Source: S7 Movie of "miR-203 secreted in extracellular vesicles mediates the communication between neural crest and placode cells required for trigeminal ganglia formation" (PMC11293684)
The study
The authors use chick embryos to ask whether the microRNA miR-203 has a role in forming the trigeminal ganglion, which is built from neural crest and placode cells, and whether these two cell types communicate.

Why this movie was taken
Explants of dorsal neural tube (source of neural crest) and trigeminal placode ectoderm, from separately electroporated chick embryos, were cultured side by side on fibronectin until their migratory cells met, then imaged live by confocal microscopy at 37°C. Neural crest cells carry a miR-203 overexpression vector with cytoplasmic EGFP. Placode cells carry a dual sensor: nuclear destabilized EGFP (half-life 4 h) with two miR-203 recognition sites, plus nuclear RFP without them; the sensor's EGFP is designed to respond to miR-203. One panel shows the EGFP channel only, as an intensity map (red highest, white intermediate, blue lowest). Cells are not labelled in the frames. The printed clock runs from 10 to 90 min over 9 frames, so probably 10 min apart. No scale is given.

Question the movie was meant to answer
How does the EGFP signal of sensor-carrying placode cells behave over time when they are cultured with miR-203-overexpressing neural crest cells?

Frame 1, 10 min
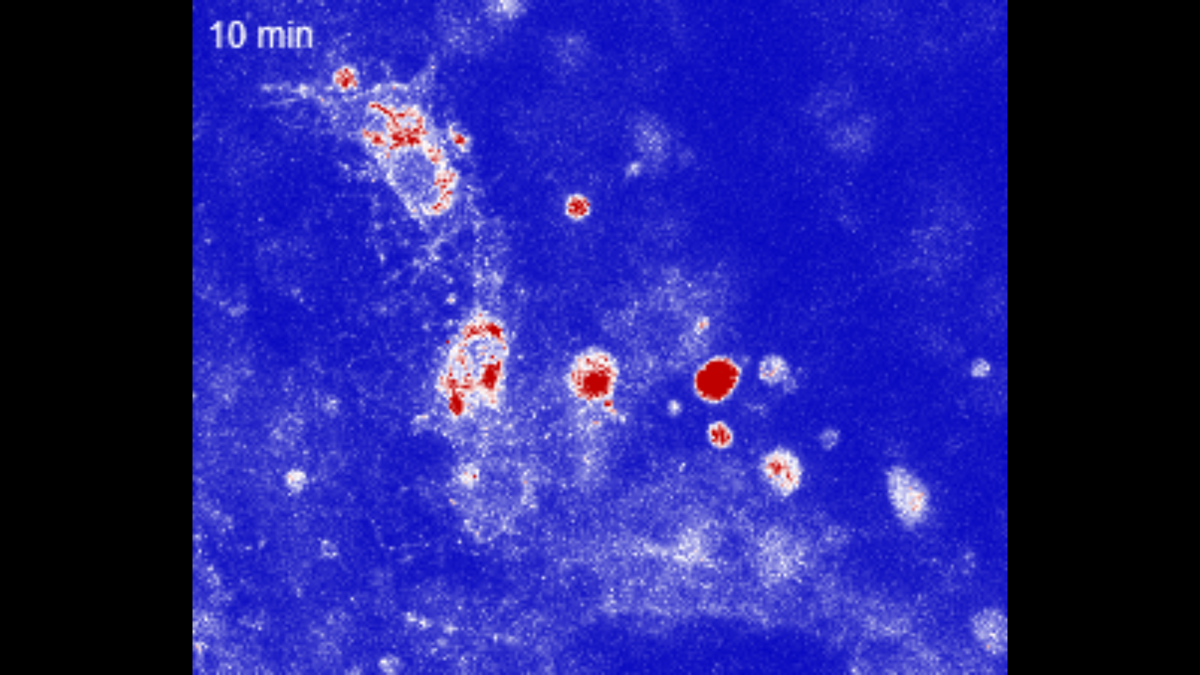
Two cell populations that build the trigeminal ganglion have met in culture: migratory neural crest cells carrying extra miR-203, and placode cells reporting whether miR-203 is active inside them. Normally a microRNA acts within the cell that makes it: loaded into Argonaute, it pairs with sites in target mRNAs, blocking translation and speeding their decay. The experiment asks whether crest-made miR-203 also acts in placode cells. If it does, sensor EGFP synthesis should fall and existing protein should drain away, while RFP, which lacks the sites, should persist. With a 4 h half-life, even a complete stop in synthesis would remove only about a fifth of the EGFP over 80 min, so a faster loss would need another contribution.

At this first time point, the compact, evenly filled bodies are probably placode nuclei with sensor EGFP. They differ widely, from one saturated nucleus to dim neighbours, as expected from uneven electroporation, although differing repression is possible. The two larger cells beside them, with patchy signal around a dimmer, nucleus-like centre and, in one, fine processes, are probably crest cells filled with cytoplasmic EGFP. The smallest bright spots could be fragments or dying cells. Without RFP here, identity and repression remain provisional.

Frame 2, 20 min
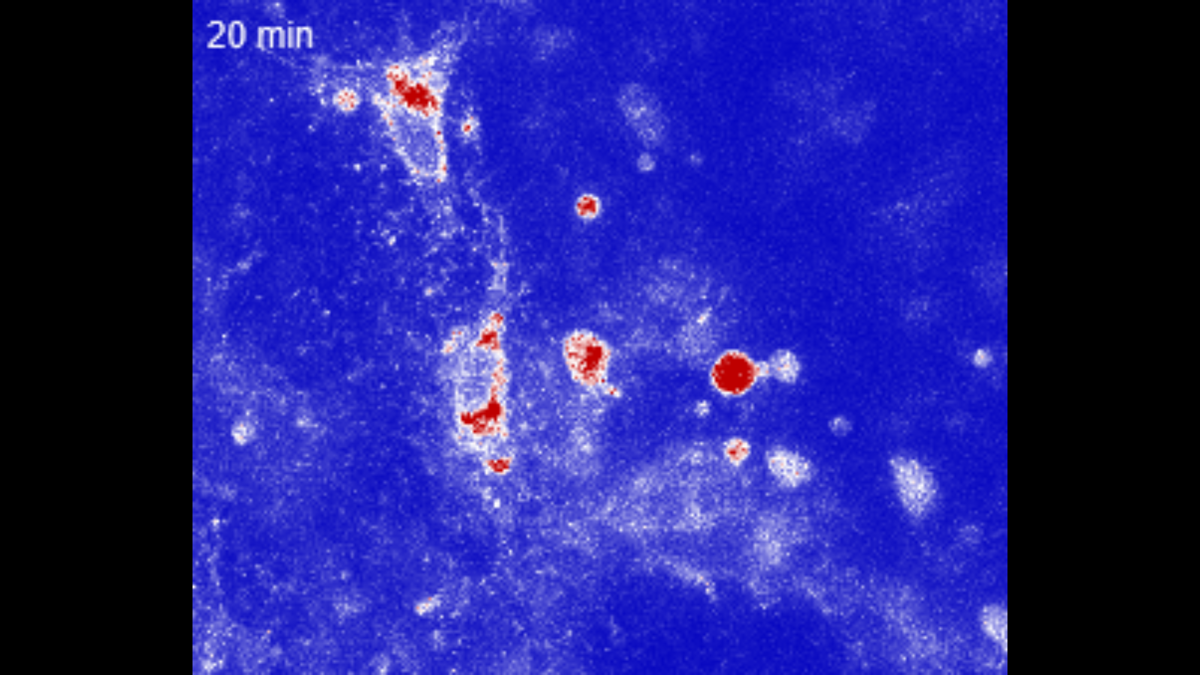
The crest cells are remodelling quickly while most of the placode sensor signal holds, so motility is clearly outpacing any change in the reporter. The upper crest cell has shifted away from the lower one, gathering its bright cytoplasm ahead of the dim nuclear region and spreading a broad, faint margin on that side, as a migrating mesenchymal cell would. The lower cell has lengthened, and a thin strand of signal between the two probably represents a cell process or retraction fibres.

The brightest presumed placode nucleus stays saturated, so it cannot reveal a modest loss. Two dimmer presumed nuclei and a small neighbouring body have lost some of their most intense signal. Stopping EGFP synthesis would remove only about 3% in 10 min, so focus or nuclear rotation could explain this better than repression.

The brightest body now has a small outgrowth toward a dim neighbour, and the one nearest the lower crest cell keeps a short tail; these may be rounded or blebbing cells rather than bare nuclear profiles.

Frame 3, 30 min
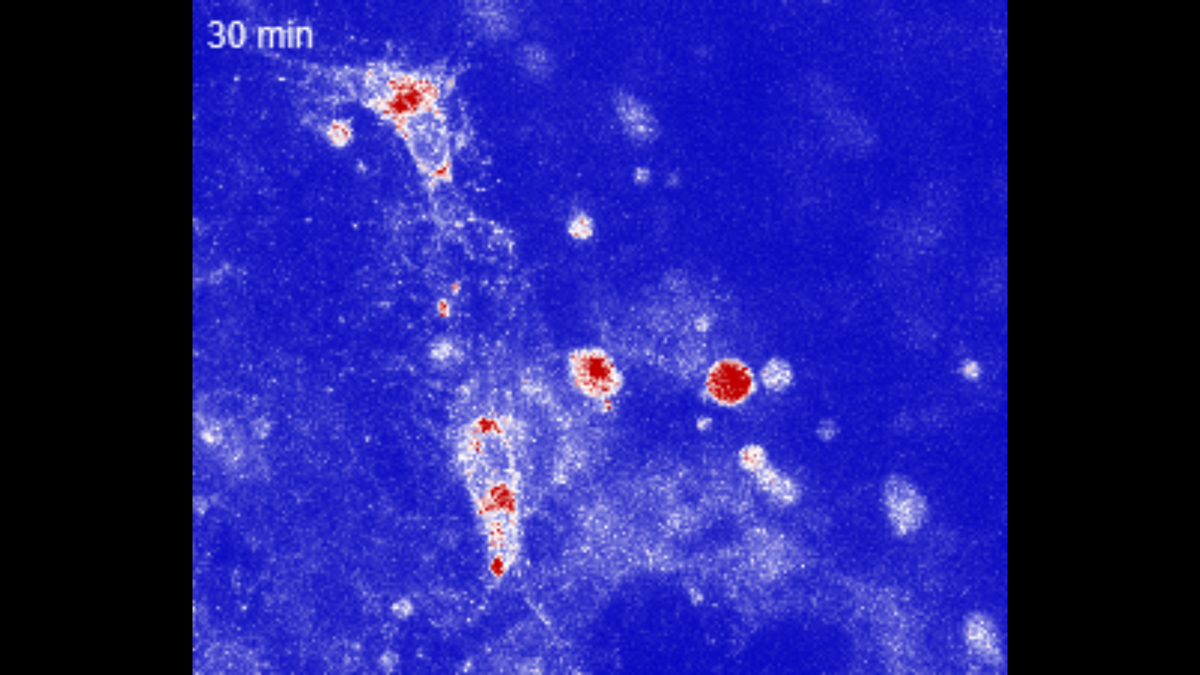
The lower crest cell is migrating away from the upper one. Its cell body has travelled about half a body length, far more than the slight movements of the placode cells, and it now tapers to a bright tip on the side facing away from the upper cell. The strand between the two has largely gone, leaving scattered bright specks behind the moving cell, as expected if it was a trailing process or retraction fibre that broke up. The two may be dispersing by contact inhibition of locomotion, known in neural crest, but no collision is visible here.

Sensor EGFP is still largely held. The brightest presumed placode nucleus remains nearly saturated, and its outgrowth has disappeared, so that was probably a transient bleb. Two small bright bodies have lost much of their strongest signal, too fast for blocked synthesis alone; focus, bleaching or cell damage is likelier. One of them now abuts an elongated, dimmer neighbour.

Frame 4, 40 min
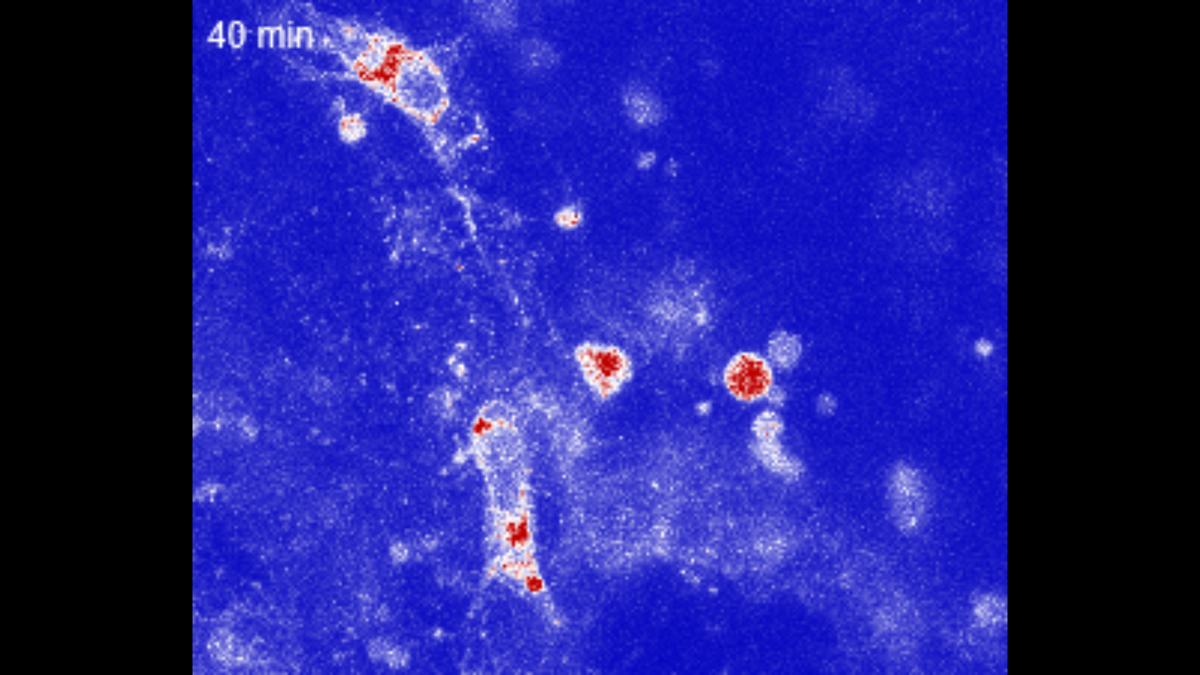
Both crest cells keep migrating apart, each now clearly polarised. The upper cell carries its bright cytoplasm ahead of a sharply outlined, dim nucleus and draws out a long, thin trailing process. The lower cell stretches further, its nucleus-like region lagging while its front broadens and forks into two fine processes.

The upper cell's strand runs toward the compact body nearest the lower crest cell, which has changed from rounded to three-cornered, one corner facing the strand. Such a process could bring crest and placode membranes together, but no contact or transfer is resolved. The angular outline also weakens my reading of this body as a placode nucleus; it could be a small whole cell, even crest.

The brightest presumed placode nucleus is now less uniformly saturated, with a wider pale rim at similar size. This may be its first sensor EGFP loss, but focus or bleaching could do the same, so the next frames must show whether it continues.

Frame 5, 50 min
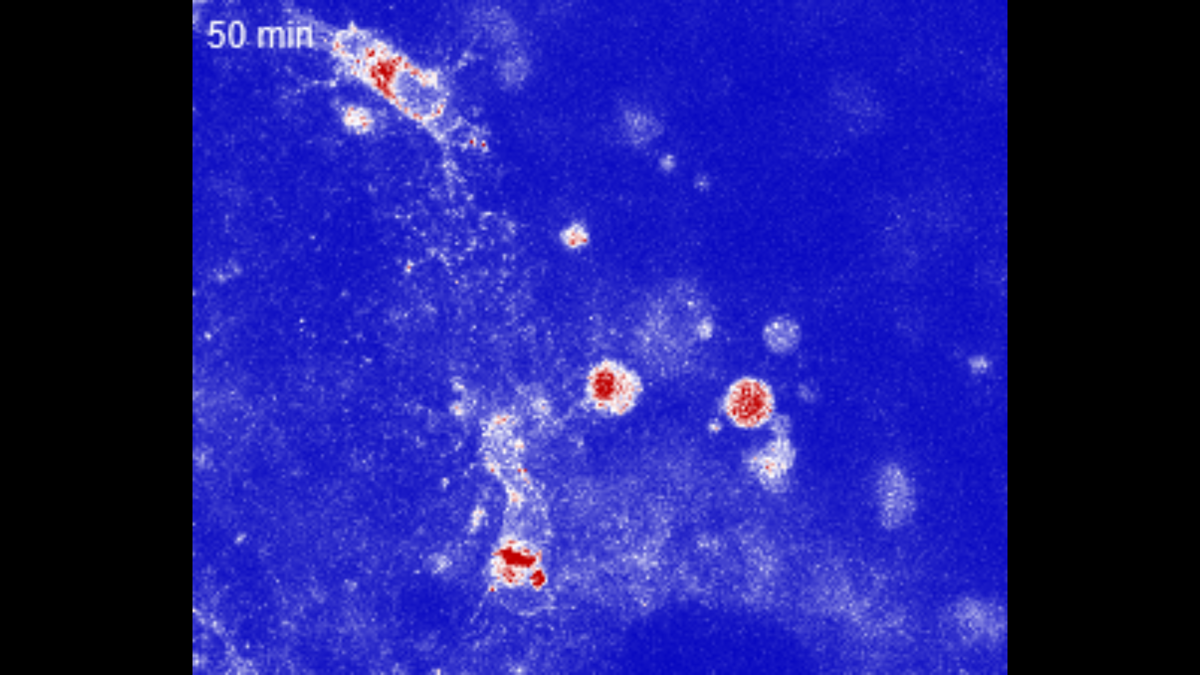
The brightest presumed placode nucleus is losing sensor EGFP for a second interval: fewer of its pixels are saturated, though it stays round and similar in size. That fits reduced synthesis with ongoing turnover, and near saturation even a loss of a few percent would show. Bleaching or focus drift could do the same, and without RFP I cannot assign it to miR-203. The loss is not general, since the elongated body beside it has drawn together and kept its signal.

The lower crest cell has packed its bright cytoplasm into a compact front behind a faint, fan-like margin, probably a lamellipodium replacing the forked processes. Its rear has narrowed to a waist, and the smooth, dim region just behind the front may be the nucleus moving forward.

The upper crest cell's long process has broken into specks. As it went, the three-cornered body rounded up, with an off-centre bright core. It may have been pulled by the strand, but could simply have rounded by itself. A faint strand now runs from it toward the lower crest cell's rear; contact is unresolved.

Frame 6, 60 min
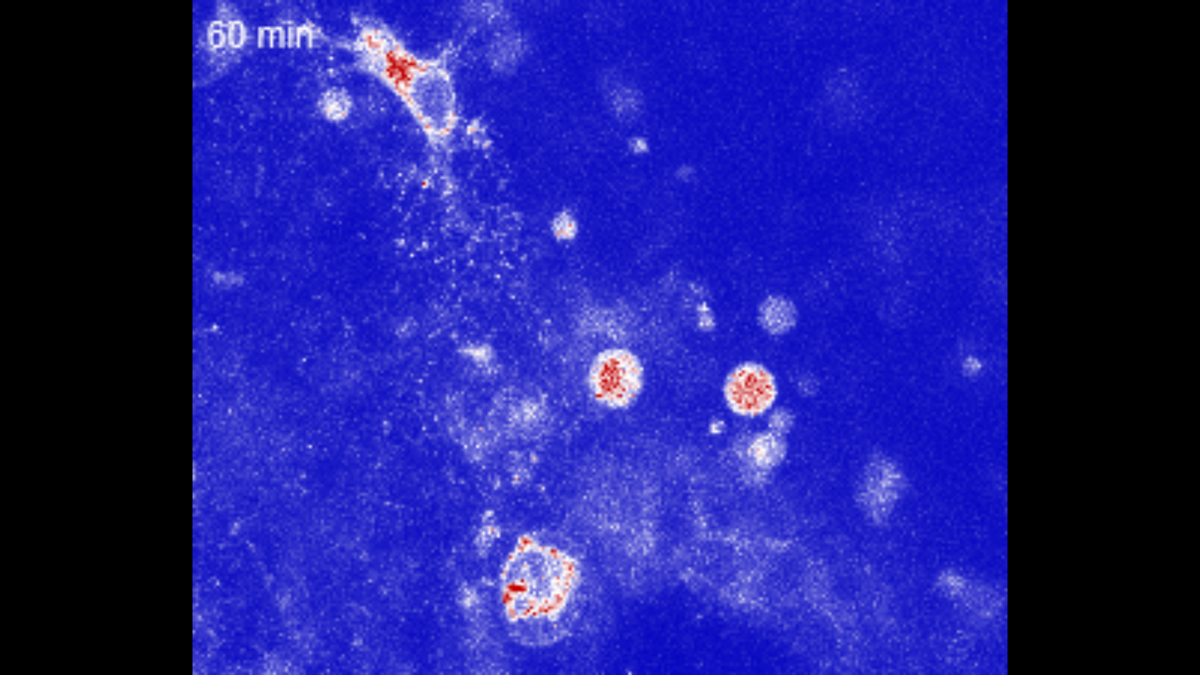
The lower crest cell has completed a migratory step. It has let go of its stretched rear and drawn up into a compact body, with bright cytoplasm ringing a dim, central nucleus and a faint lamellipodium still ahead. This supports the earlier reading that the nucleus was moving into the front. The vacated path keeps only scattered specks, probably membrane fragments left by the rear, and the faint strand toward the rounded body has gone, so any contact there was brief or never existed. The upper crest cell still holds its cytoplasm ahead of a sharply outlined nucleus, with similar specks behind. Such remnants could carry cargo, but no uptake is visible.

Sensor EGFP in the brightest presumed placode nucleus falls for a third interval, without shrinkage, and this is its steepest drop: the centre loses about a sixth of its displayed intensity, when blocked synthesis could remove only about 3% in 10 min. The rounded body dims at its core by a similar fraction, the elongated neighbour loses its brightest spots, and an isolated small body and the lower crest cell, which should carry no sensor, dim too. So fast and shared a drop points to focus or detection rather than miR-203 alone, although the lower crest cell has also changed shape. The upper crest cell's brightest cytoplasm is unchanged, which argues against bleaching as the only cause.

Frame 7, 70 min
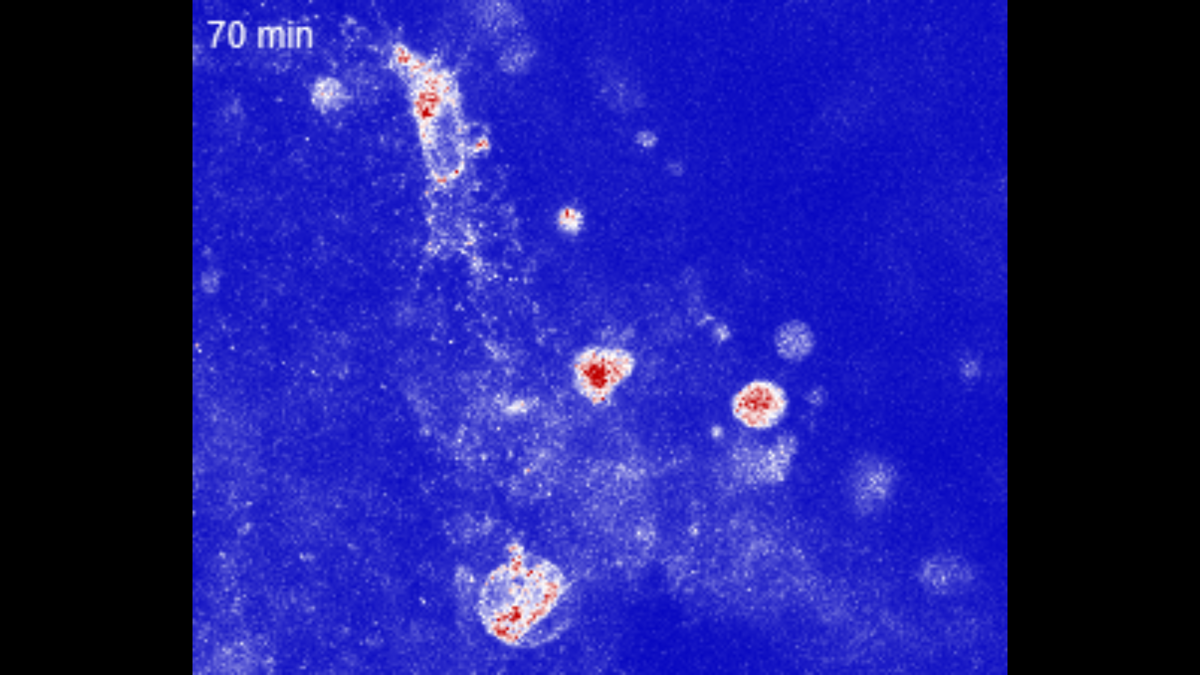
The brightest presumed placode nucleus pauses in its loss of sensor EGFP. Its profile flattens and shrinks slightly and its pale rim widens, but its centre holds the brightness it had 10 min ago. A block on synthesis with steady turnover should not pause, although its effect over one interval would be only about 3%. The rounded body regains a strongly saturated core as it becomes three-cornered again, and a small isolated body brightens too, so part of the previous shared drop was probably focus or detection. Redistribution of EGFP or thickening could add to the recovery; new synthesis is a less likely cause at this speed. The elongated neighbour instead fades to a diffuse patch, far too fast for blocked synthesis alone, so it has probably spread or left focus. With no strand attached to the three-cornered body, its corners probably arise from its own contractions or blebs, which weakens the idea that it was pulled.

The upper crest cell has stopped advancing: its front has withdrawn and its nucleus has slid rearward, bringing it closer to the speckled trail, perhaps a pause or change of polarity. The lower crest cell creeps slightly farther, leaving a short stub at its rear. Neither crest cell resolvably touches a placode cell.

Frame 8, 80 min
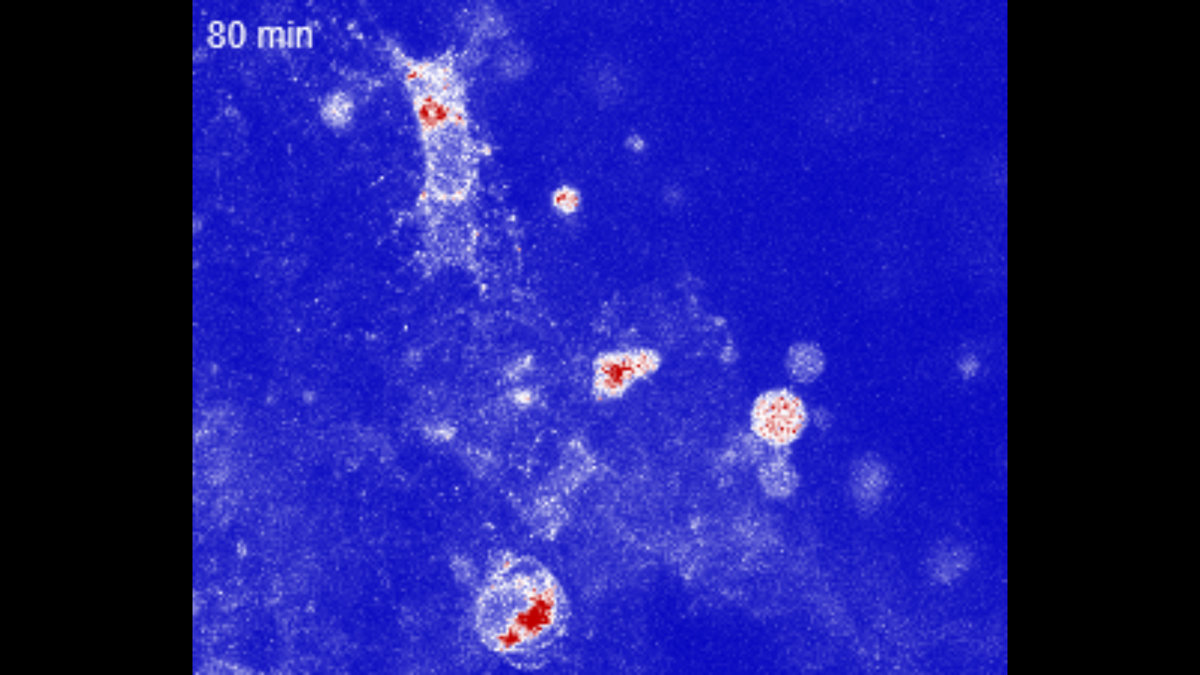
The brightest presumed placode nucleus dims again, but mainly by spreading its sensor EGFP over a larger profile. Its saturated core has broken into scattered pixels on a paler, evenly filled disc; its centre is almost a fifth dimmer while its area is about a quarter larger, and the signal summed over the whole profile has not fallen. Swelling, flattening or a different optical section therefore explains this step better than turnover. The elongated neighbour has re-formed as a compact round body but stays dim, so spreading alone does not explain its fading; focus or real loss remains possible. The three-cornered body stretches a lobe toward the brightest nucleus and keeps a saturated core, but its summed signal falls by roughly a sixth, so it is not spared.

The upper crest cell now looks more like it is reversing polarity than pausing. Its nucleus slides farther back, a broad speckled margin lies beyond it, and the old front narrows to a thin, probably retracting, process. The lower crest cell has absorbed its stub, rounded up and gathered EGFP into one saturated mass, which argues against strong uniform bleaching, though thickening could mask it.

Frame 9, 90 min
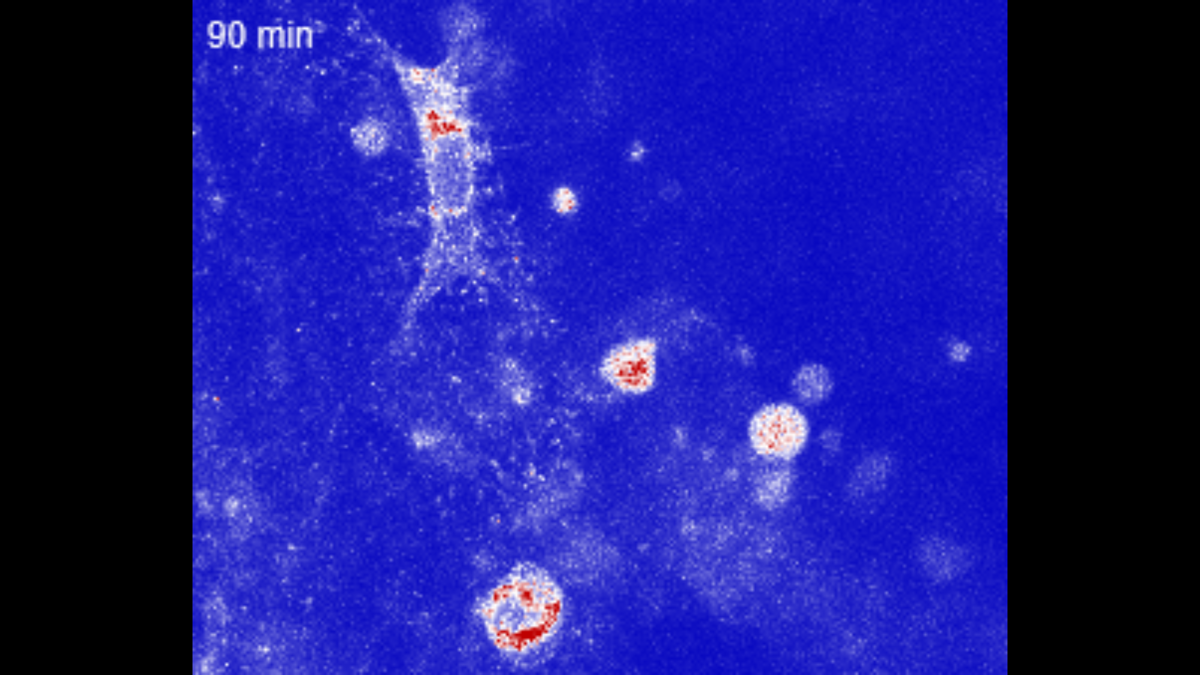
The brightest presumed placode nucleus loses a little more sensor EGFP: the saturated pixels thin out further on an evenly filled disc whose size is unchanged, so this small step is not simple dilution. The whole decline is harder to assign to miR-203. Since 30 min the centre has dimmed by about 40% on the display scale, whereas blocked synthesis with a 4 h half-life would remove about 16% in an hour; a larger profile, focus or bleaching must contribute, and repression is neither shown nor excluded. The loss has also not been steady, with a pause at 60–70 min and a step at 70–80 min that came with enlargement.

Other cells have dimmed as well. The three-cornered body has pulled in its lobe and kept a saturated core, yet its summed signal is about a quarter below that at 10 min. The upper crest cell, which should carry no sensor, has lost about a fifth of its brightest signal since 20 min, and so has the diffuse glow across the culture. The dim neighbour brightens slightly, so it was probably partly out of focus.

The upper crest cell draws its speckled rear margin into a tapering, forked process but keeps its old front, so it is now bipolar, not clearly reversed. The lower crest cell stays rounded, its EGFP spread around the nucleus. Neither visibly touches the fading nucleus, so any transfer route is unseen.

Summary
Neural crest and placode cells together build the trigeminal ganglion. Here the crest cells overexpress miR-203, and the placode cells carry an EGFP sensor that miR-203 should silence by blocking translation and destabilising its mRNA, after which existing EGFP decays with a 4 h half-life. Cell identities are inferred from EGFP distribution.

From 10 to 30 min, two presumed crest cells remodelled and moved apart while the brightest presumed placode nucleus stayed nearly saturated. By 50 min the lower crest cell had gathered cytoplasm at its front. It then released its rear and rounded up (60–90 min). The upper cell migrated away, paused near 70 min and was bipolar by 90 min.

The brightest nucleus dimmed from 30–40 min, fell fastest at 50–60 min, paused at 60–70 min, and kept only scattered saturated pixels at 90 min. Several dimmer bodies faded, some blurring as they did so. A three-cornered body kept a saturated core but also lost about a quarter of its summed signal.

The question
Sensor EGFP declines in presumed placode cells cultured with miR-203-overexpressing crest. The clearest is the brightest nucleus: saturated at 10 min, reduced at 50 and 70 min, and mostly below saturation at 90 min. An oval body farther from the crest cells fades almost into the background.

The movie answers the question partly. It shows the loss, but not that miR-203 caused it or that crest cells delivered it. The brightest nucleus loses about 40% of its central intensity between 30 and 90 min on the display scale, more than the 16% that blocked synthesis with a 4 h half-life allows. The upper crest cell, which should carry no sensor, and the diffuse glow across the culture also dim by about a fifth, so focus drift or bleaching probably contributes. The rounded lower crest cell does not dim clearly, so uniform bleaching is not the whole account. Neither RFP nor a control culture is shown, and no transfer is visible.

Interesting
1. EGFP specks and fine fibres lie behind the upper crest cell from 10 min onward, and the trail remains when the cell moves back over part of it (70–90 min). These could be retraction-fibre fragments or migrasomes. Cultured chick cranial neural crest cells do leave retraction fibres and nucleic-acid-containing migrasomes, and take up migrasomes themselves (PMC9270958). The specks are clear; their nature here is a guess. Membrane and tetraspanin labels, electron microscopy and tracking of labelled miR-203 would test it.

2. The fading nucleus gains about 40% in profile area between 10 and 90 min, nearly a fifth in diameter, mostly at 10–20 and 70–80 min. Swelling or flattening could therefore explain the dimming at 70–80 min, when the summed signal did not fall, but not the larger loss at 30–60 min, when the area hardly changed. I am fairly sure of the wider profile, not of a volume change. Z-stacks with the RFP/EGFP ratio and total EGFP per nucleus would separate dilution from loss.

3. The lower crest cell stays rounded after its migratory step (60–90 min). It may be preparing to divide, losing adhesion or suffering stress; its still-visible nucleus-like centre does not decide. Confidence in the cause is low. Longer imaging with chromatin, adhesion and caspase reporters, against control-vector crest, would distinguish these.

